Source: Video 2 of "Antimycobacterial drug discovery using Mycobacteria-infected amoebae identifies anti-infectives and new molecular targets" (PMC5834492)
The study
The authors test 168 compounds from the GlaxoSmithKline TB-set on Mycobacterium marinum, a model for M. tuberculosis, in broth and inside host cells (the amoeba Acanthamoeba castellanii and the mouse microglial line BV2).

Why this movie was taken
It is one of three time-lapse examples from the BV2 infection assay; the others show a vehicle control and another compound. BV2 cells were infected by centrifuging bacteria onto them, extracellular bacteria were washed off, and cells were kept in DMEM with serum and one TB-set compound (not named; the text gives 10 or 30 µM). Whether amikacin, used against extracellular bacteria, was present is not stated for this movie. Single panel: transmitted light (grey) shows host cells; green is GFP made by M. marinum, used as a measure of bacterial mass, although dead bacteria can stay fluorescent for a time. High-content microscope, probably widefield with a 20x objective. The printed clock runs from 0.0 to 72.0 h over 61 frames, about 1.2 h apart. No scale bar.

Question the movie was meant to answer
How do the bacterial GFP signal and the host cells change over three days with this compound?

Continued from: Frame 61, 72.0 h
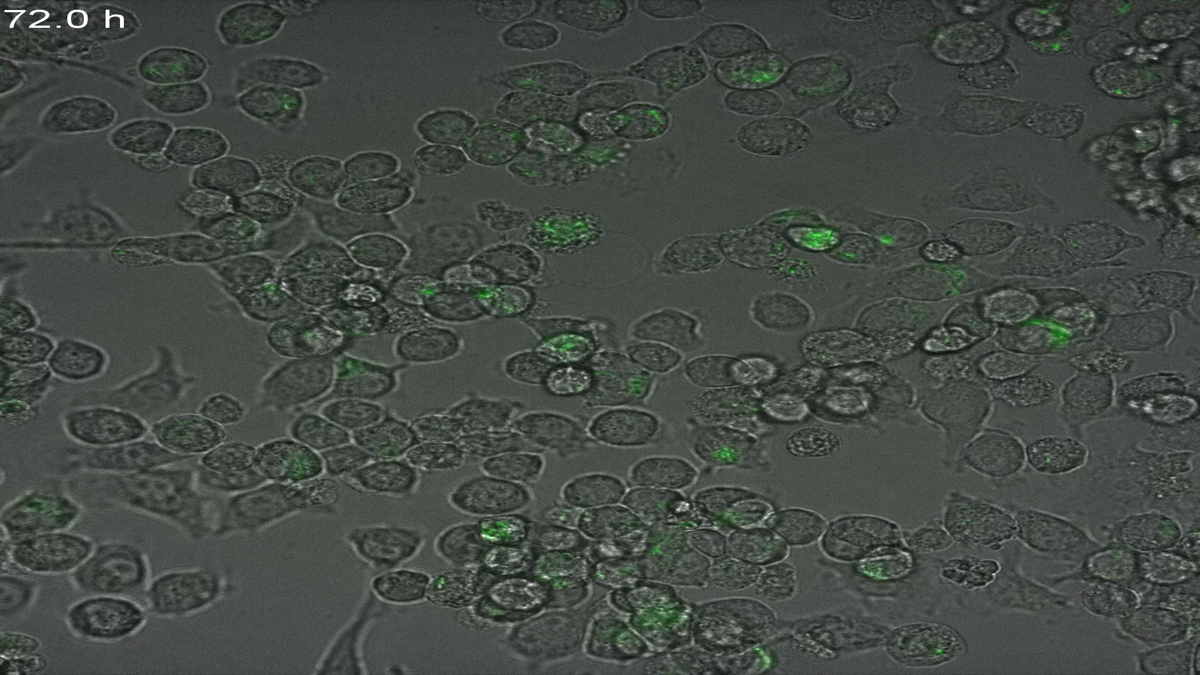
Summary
BV2 microglia and *M. marinum* contest the inside of the host cell: phagocytes try to contain bacteria that can otherwise multiply, kill the host and spread. At 0 h infection was uneven, with most GFP in piled-up cells and many hosts apparently uninfected. By 9.6 h motile microglia had carried their bacterial bundles through changing contacts, and total GFP had fallen about 30%, largely because an infected pile left the field. It recovered almost fully at 12.0 h as infected cells entered. Host coverage rose from roughly half the field to more than four fifths by 20.4 h and stayed well above the start; proliferation probably contributed. Throughout, single hosts became granular, blebbed or fragmented, some with GFP and some without, but no spreading lesion formed, and some granular-looking infected hosts regained smooth outlines. The central pile opened at about 58.8 h into several living, infected hosts. One heavily loaded cell probably died at about 67 h, leaving a GFP-speckled remnant. At 72 h most microglia were intact and mobile, and GFP was about 40% below its start.

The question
With this compound bacterial GFP does not grow: it declines to about 65% of its start by 36 h and 60% at 72 h, partly through host traffic, while host coverage increases and cells keep moving. In the vehicle-control movie GFP doubles by 20 h and rises about fourfold by 72 h, and most hosts break down and stop moving by about 48 h. The movie therefore supports restricted bacterial growth with hosts protected rather than poisoned, despite scattered deaths. These are single fields, the control began with about six times more GFP, display settings may differ and amikacin use is unstated, so the size of the effect is uncertain. Stasis and killing cannot be separated: GFP is long-lived, and a decrease is only suggestive of killing (PMC3909256).

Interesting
1. Bacteria often lie as a one-sided crescent, as in the lower-left host from about 39.6 to 45.6 h. They may share one compartment or be excluded by the nucleus. I am fairly sure of the pattern but not its cause. Confocal imaging with LAMP1, galectin-3 and nuclear markers would test this.

2. A granular look is a poor guide to host death. The left-centre host was granular at 45.6 h but outlined and infected at 52.8 h, and another was ruffled at 62.4 h and smooth at 63.6 h. Conversely, blebbed cells without obvious GFP appear at 39.6 and 51.6 h. Debris handling, transient blebbing, crowding or compound toxicity could contribute. My confidence is moderate, since cells are matched across 1.2 h gaps. Tracking caspase-3/7 and propidium iodide signals at shorter intervals, with and without infection and compound, would separate these causes.

3. Dying hosts can retain GFP-bearing bacteria, and the compact body pressed among neighbours at 72 h may be a route of spread by corpse uptake. In *M. tuberculosis*, bacteria grow in dead macrophages, and cells that internalize them often die in turn (PMC5319838); no such cascade appears here. Confidence is low, because no engulfment was seen. Differently labelled donor and recipient hosts, a bacterial viability reporter and blocked phagocytosis would test it.

